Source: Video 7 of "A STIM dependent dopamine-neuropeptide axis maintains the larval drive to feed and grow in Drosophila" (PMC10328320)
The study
The authors ask how the ER calcium sensor STIM and a subset of central dopaminergic neurons (marked by the driver THD'GAL4) affect feeding and growth in Drosophila larvae. One test is RNAi knockdown of tyrosine hydroxylase (TH), a key dopamine-synthesising enzyme, in these neurons.

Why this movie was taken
It is one of three videos, of the knockdown (THD'>dsTH) and its two genetic controls (THD'/+ and dsTH/+). This one is the dsTH/+ control: the larva carries the TH RNAi transgene without the GAL4 driver. Age 82-86 h after egg laying. For this assay 1-3 larvae were placed in a drop of 2% yeast solution in a petri dish and filmed on a stereo microscope; mouth hook contractions were counted by eye as a measure of feeding. Single view, no fluorescent marker. The methods give 30 s recordings; the file has 100 frames, no clock is printed and the frame interval is not stated. Scale bar 2.0 mm.

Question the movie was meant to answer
How does a larva of this control genotype move its mouth hooks, and how often, in yeast solution?

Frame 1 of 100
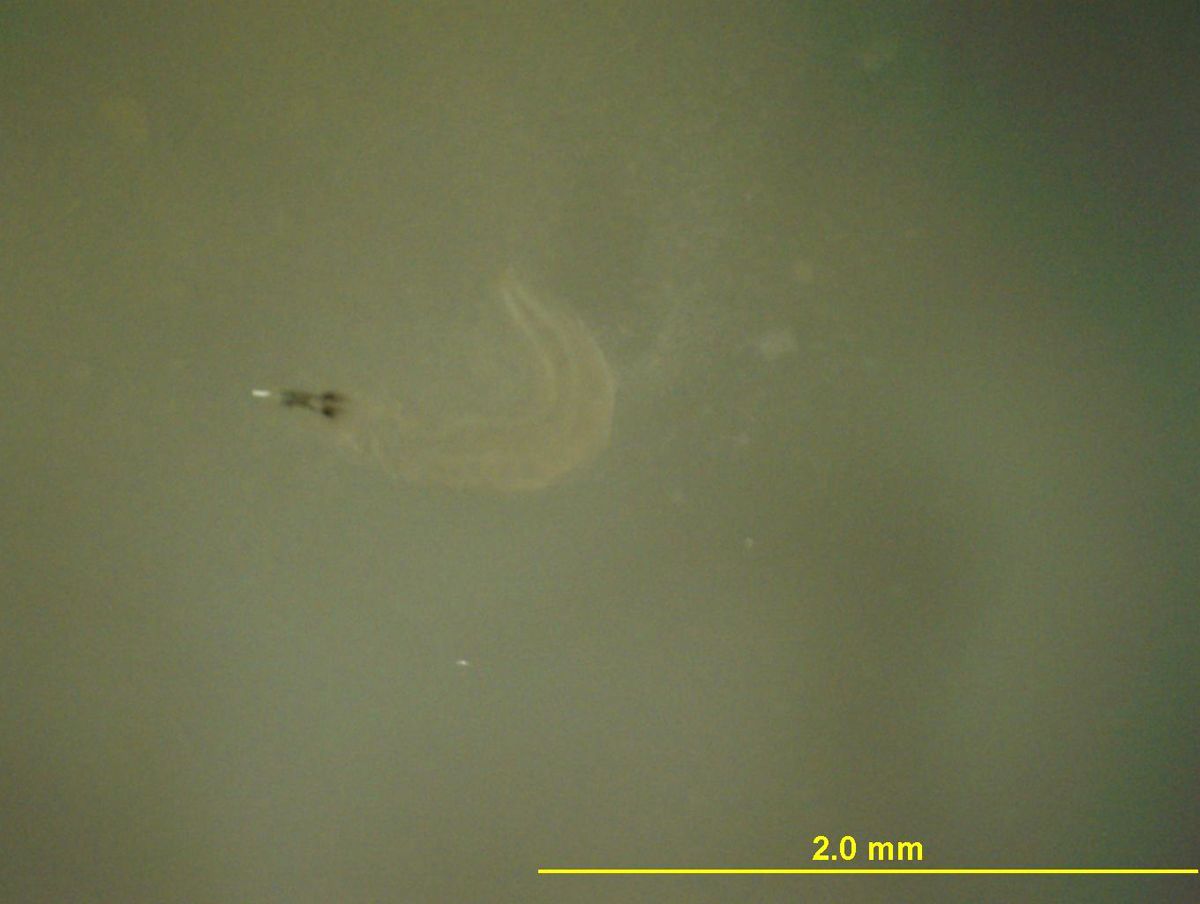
A Drosophila larva feeds by driving its cephalopharyngeal skeleton, a jointed frame of sclerotised cuticle. From other work, separate motor neurons in the subesophageal zone drive mouth hook elevators and depressors, dorsal protractors that tilt the head, and cibarial dilator muscles that pump food into the pharynx (PMC4529123). Hook and head-tilt movements probably serve crawling as well as feeding (PMC4068981), so hook contractions are an indirect measure of feeding. Dopamine's role is unsettled: activating dopaminergic neurons slowed only the pumping rhythm (PMC4068981), while another group found that lowering dopamine affected feeding only if done during embryonic development (PMC3364880).

This larva carries the dsTH transgene but no GAL4 to switch it on, so its central dopaminergic neurons should still make tyrosine hydroxylase. It tests whether the transgene alone alters feeding, giving a baseline for the knockdown.

The larva now lies bent into a hook shape in the yeast solution, its translucent body barely distinguishable from the liquid. Only the skeleton stands out, because its cuticle is dark: a narrow front part, probably the mouth hooks and the piece they hinge on, leads back to two darker lobes, probably the paired pharyngeal plates. That marks the head end, which reaches away from the curled trunk. Pale lines along the trunk are probably air-filled tracheae. One still cannot show whether the hooks are cycling, or in which phase.

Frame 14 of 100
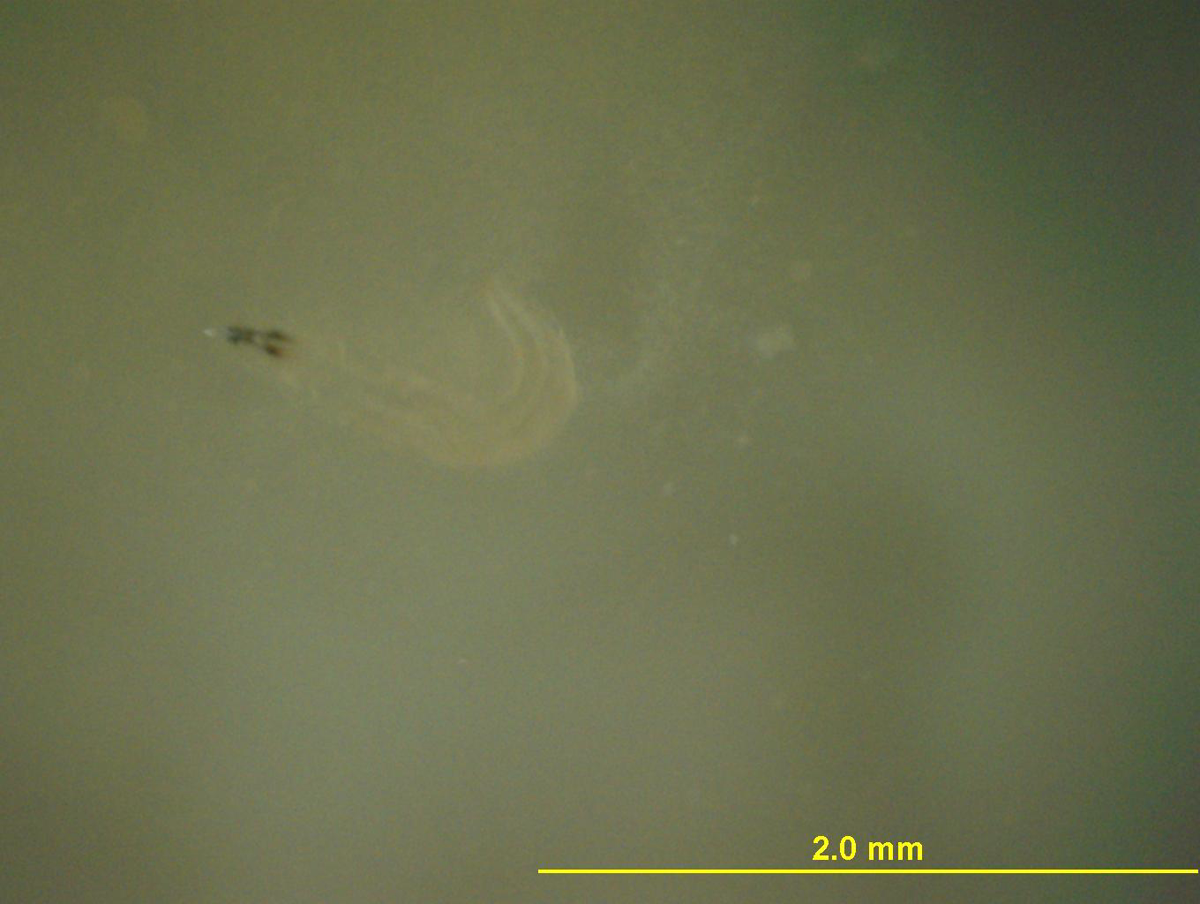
The larva is working its mouth hooks: the front part of the cephalopharyngeal skeleton repeatedly flexes and re-extends while the two rear lobes stay together. This supports identifying the front as the hooks and their hinge. The skeleton shortens with its tip bent aside around frame 5, is long and straight by frame 7, bends again around frame 12 and has straightened now. Depressor muscles probably flex the hooks while antagonists and protractors reset them, although upward or downward tilting of the head could also foreshorten the skeleton.

The head also swings from side to side and ends about 0.2 mm from its starting place. The trunk follows by roughly 0.1 mm but remains bent, so the larva is shifting forward slightly, probably through body-wall muscle and perhaps hook pulling.

At least two flexions show that the motor programme runs in this control. They do not give a reliable rate, and swallowing cannot be seen.

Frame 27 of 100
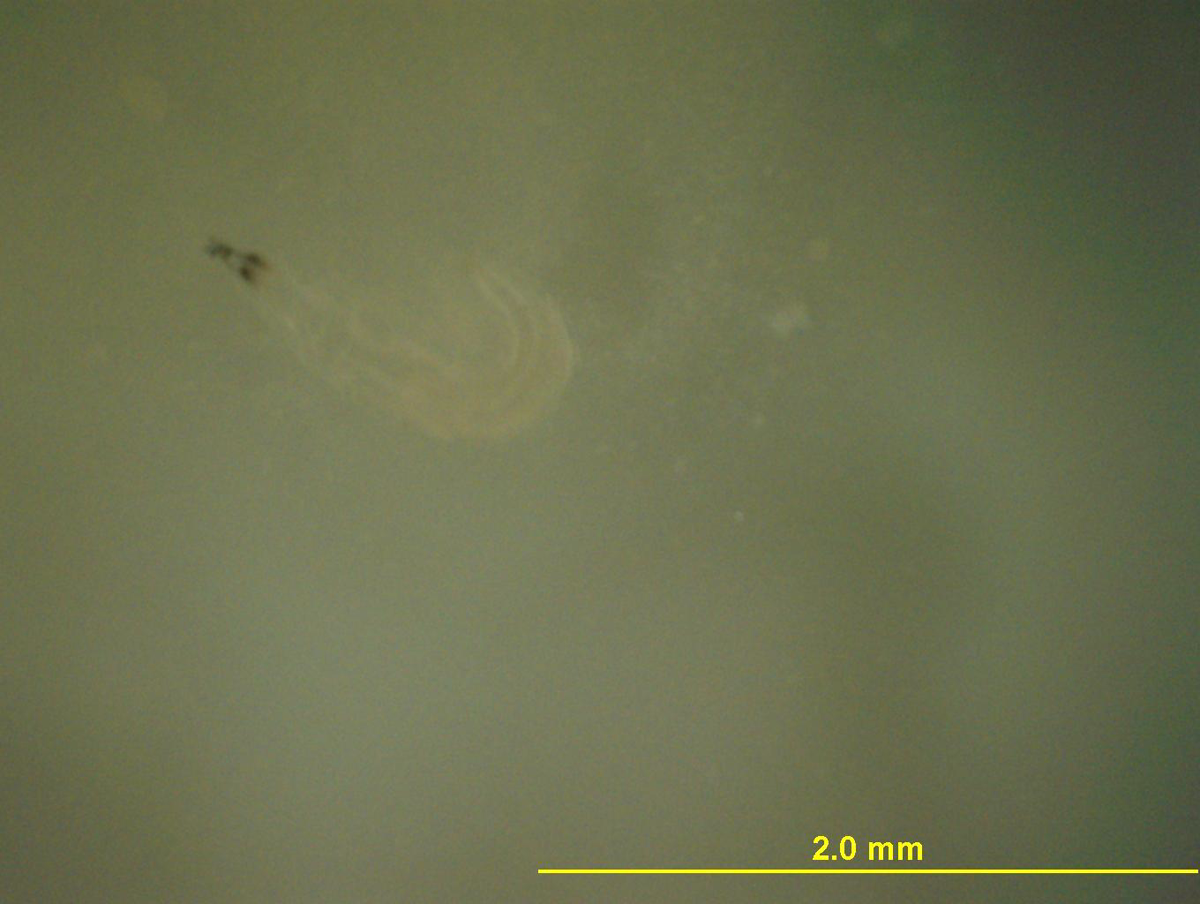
The larva keeps cycling its mouth hooks while turning its head, so the feeding programme and body bending run together. The hooks and their hinge are extended around frame 16, flexed sideways around 18, straight again around 21, and flexed around 23. By 24 they are straight again, and by 27 the front looks slightly blurred after another change of posture. The recurrence fits alternating drive to hook depressors and their antagonists, probably from subesophageal motor circuits, although head tilt may still mimic some flexion; the shortening at 25, with straight hooks, probably is tilt.

The head ends about 0.2 mm nearer the tail side, tightening the body's curve, probably because body-wall muscles shorten along its inner side. Suspended particles drift with the larva this time; relative to them the trunk shifts only about 0.06 mm, continuing the small advance seen by frame 14.

This control therefore sustains hook movement with little travel. The brief flexions are too sparsely resolved to give a rate, and no swallowing is visible.

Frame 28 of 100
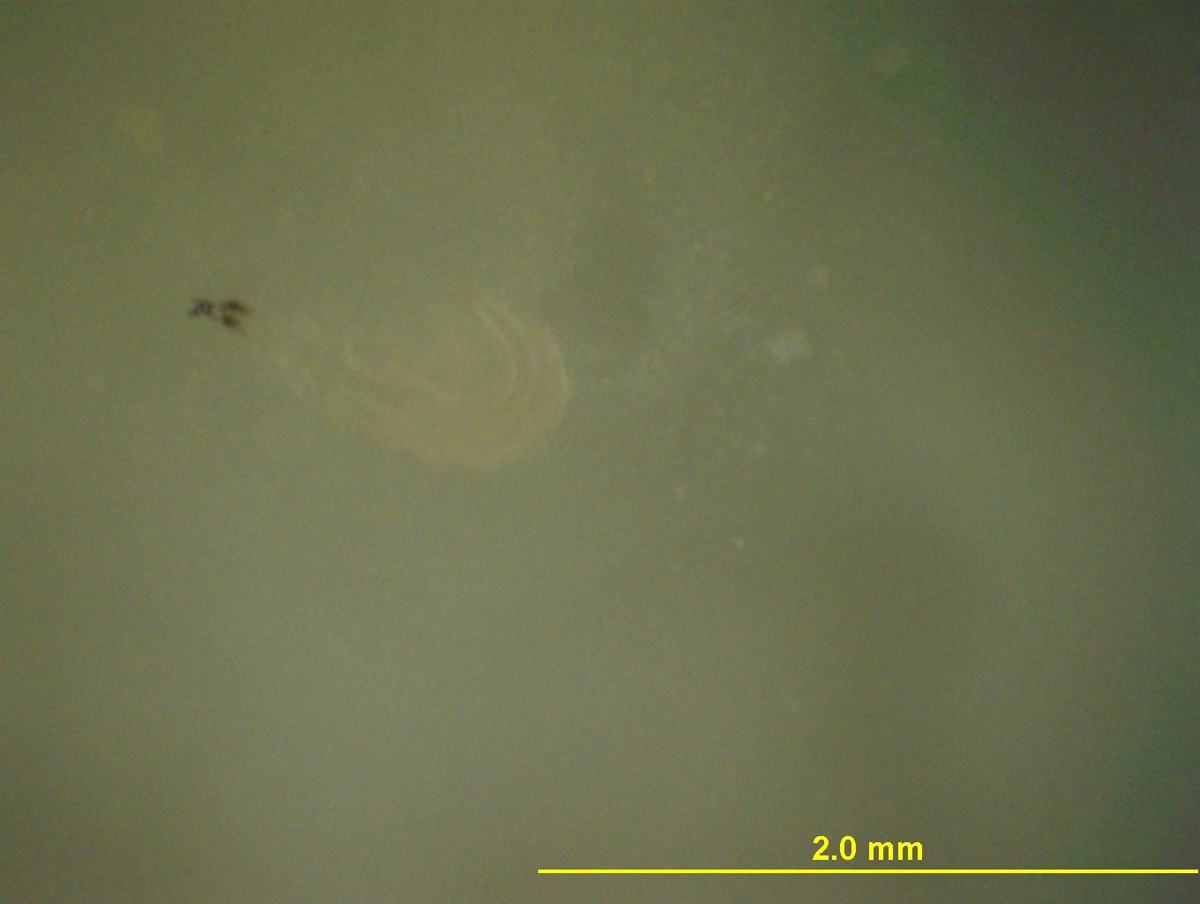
The larva swings its head outward and slightly loosens the body's curve, reversing part of the tightening seen by frame 27. Relative to the suspended particles, the head moves about 0.1 mm away from the tail side, and the whole cephalopharyngeal skeleton turns with it by roughly 20°. Body-wall muscles on the outer side of the bend probably shorten as those on the inner side relax. Passive recoil of the pressurised body could contribute.

The trunk and particles shift together by about 0.08 mm, so the larva is carried by the liquid, or the dish moves, rather than crawling.

The skeleton also shortens slightly, by about 0.01 mm, and the hooks look stubbier ahead of the rear lobes. Depressor muscles may be starting to close the hooks, but one step this small could equally come from head tilt, so I do not count it as a contraction yet. The earlier flexions came with outward head swings like this one, so head tilting and hook closing may belong to the same feeding stroke, seen obliquely because the larva is partly rolled.

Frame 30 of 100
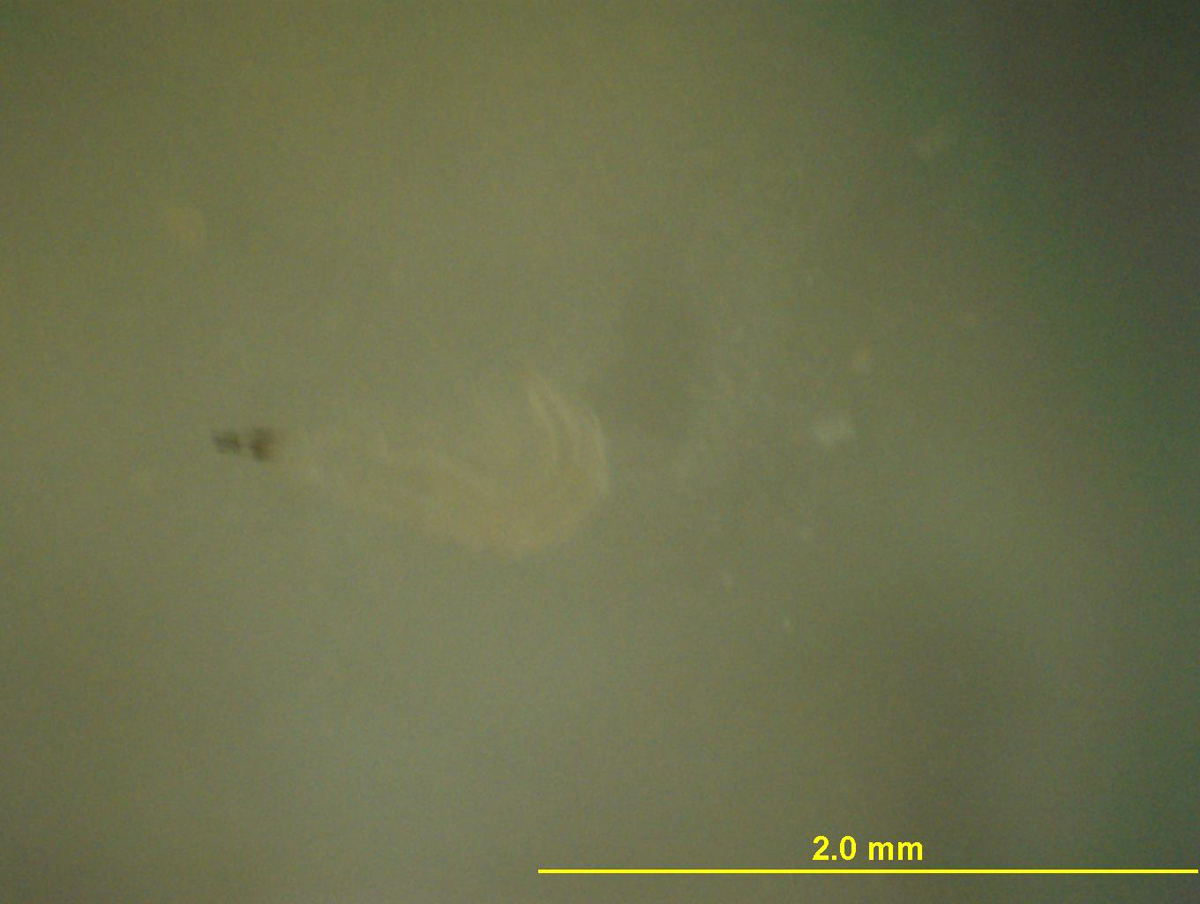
The larva completes a probable mouth hook stroke while its head continues to swing outward. At frame 29 the hooks look short and turned aside and the skeleton is about 0.02 mm shorter than at 27, much as in the earlier flexions near 18 and 23. By frame 30 the front part reaches further ahead of the rear lobes again. Depressors probably closed the hooks over frames 28-29 and their antagonists are now reopening them, keeping the earlier spacing of five to seven frames. The skeleton is blurred at 30, probably by the fast movement of the dish or liquid, or by roll, so the rear lobes merge and its length there is uncertain.

Relative to the suspended particles, the head moves about 0.15 mm away from the tail side over two frames, in two similar steps, while the trunk stays nearly in place among them. Body-wall muscles on the outer side of the bend are probably still contracting, with recoil of the pressurised body as a possible aid. The larva and the particles also shift together by nearly 0.3 mm, so most of its displacement is not crawling.

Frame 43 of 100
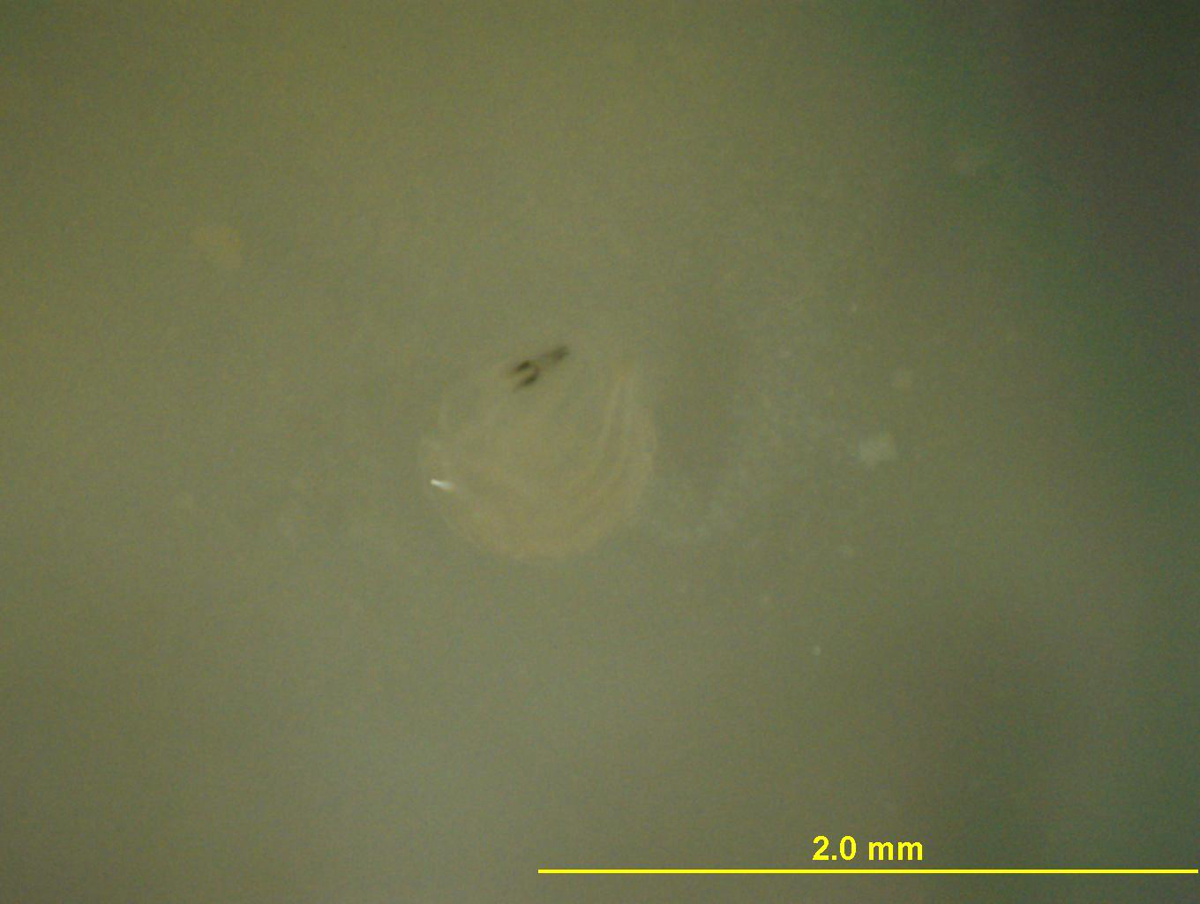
The larva finishes its outward swing, then reverses into a strong bend that brings its head round toward its tail. The head reaches furthest out around frames 32-34. It then sweeps back, turning fastest between 37 and 41, when the skeleton rotates by well over 90°, and slowly closes the body into a near ring. The head ends about 0.8 mm nearer the tail side relative to the particles. Most of the trunk holds its place, but the tail end swings outward by nearly 0.2 mm, so the bend is shifting from the rear segments toward the front ones. Body-wall muscles along the inner side of the front probably shorten as those opposite relax. This may be searching, or turning without firm hook purchase.

Around frame 34 the hooks kink aside from the rear lobes and are straight again by 36-37, so one flexion is likely. The skeleton shortens to about 0.16 mm around 39-41, in mid-turn, and is long again by 42. The hooks stay straight, so head tilt is the simpler reading, though a weak stroke cannot be excluded.

The rear lobes reappear as a distinct pair at 31, supporting their identity as pharyngeal plates and making roll or blur the reason they merged at frame 30.

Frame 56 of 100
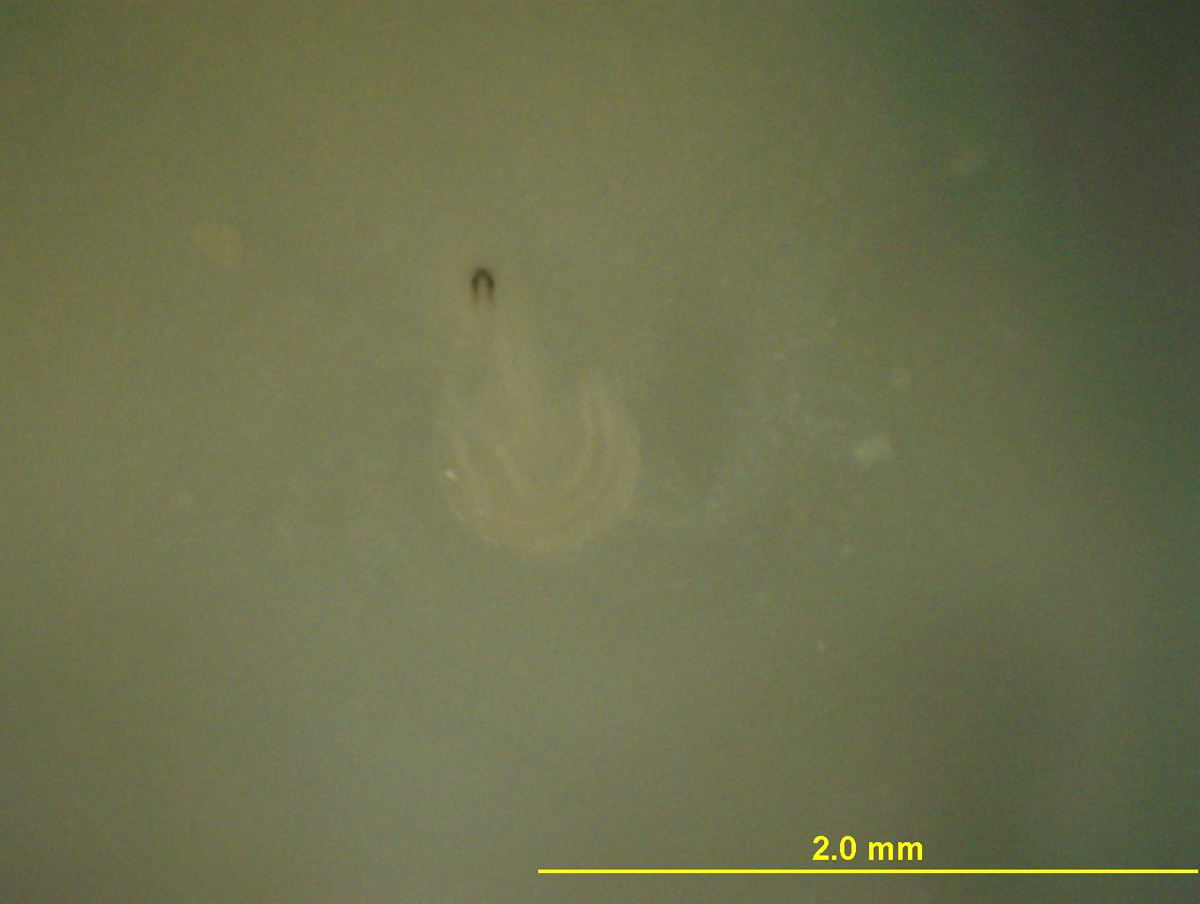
The larva reverses its tight bend and reaches its head out of the ring. The skeleton turns by roughly 60°, mostly between frames 45 and 49. By frame 54 the front segments form a narrow neck well beyond the trunk, which stays nearly in place among the suspended particles. Inner-side body-wall muscles probably relax, while circumferential muscles narrow the front segments and internal fluid pressure lengthens them. The head is thus extended from a stationary trunk, without crawling.

Two probable hook contractions accompany the reach. From 49 to 51 the skeleton shortens from about 0.19 to 0.14 mm, the hooks become stubby and the plates draw back slightly; by 52 the hooks show ahead again. The skeleton then advances about 0.1 mm by 54 and draws back about half as far by 56. The front part, visible at 52 and blurred at 54, is now gone, leaving a sharp arch, probably the pharyngeal plates joined at their front. Depressors folding the hooks beneath the skeleton, followed by retraction, fit both events, and they lie about five frames apart; a steep head tilt could hide the hooks too, and may itself be part of the stroke. The blurred, shortened skeleton at 45-46 is too unclear to score.

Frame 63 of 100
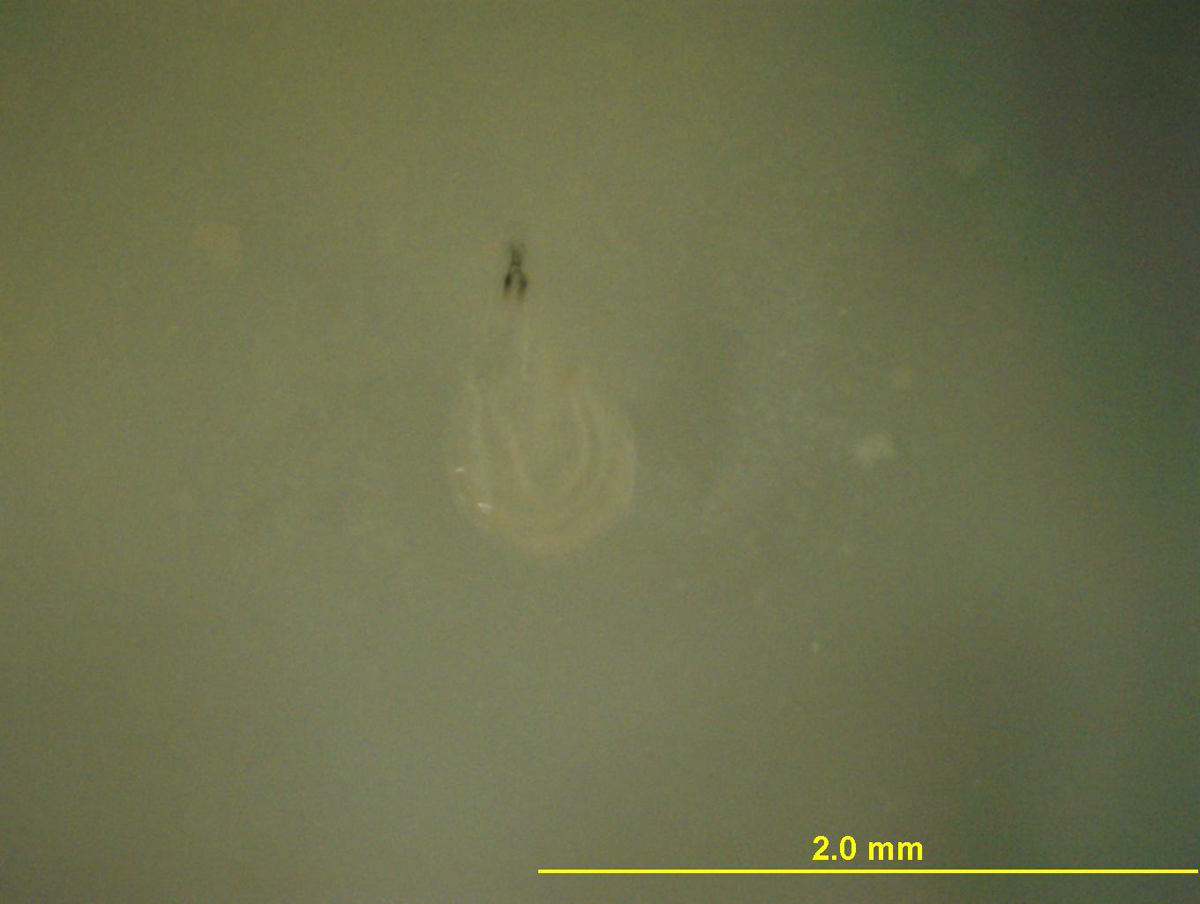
The larva runs a fairly complete mouth hook cycle while its curled trunk stays put. The hooks reappear ahead of the pharyngeal plates at frame 57 and stretch out at 58-59 as the plates advance about 0.07 mm. By 61 the hooks bend aside with the plates still forward; at 62 the skeleton is short, and by 63 the plates have drawn most of the way back while the hooks re-extend. This order suggests that protractors push the skeleton out, depressors close the hooks, then retractors pull it back as the hooks reopen. Head tilt could still add some foreshortening.

The quick reappearance after 56 strengthens that frame as a contraction. The folds at 56 and 61-62 lie about six frames apart, resembling the earlier spacing of five to seven, so one motor rhythm may persist across postures, though faster strokes could fall between frames.

The head also drifts about 0.1 mm toward the tail side, probably through mild body-wall bending. Trunk and particles barely move, so these strokes produce no visible travel.

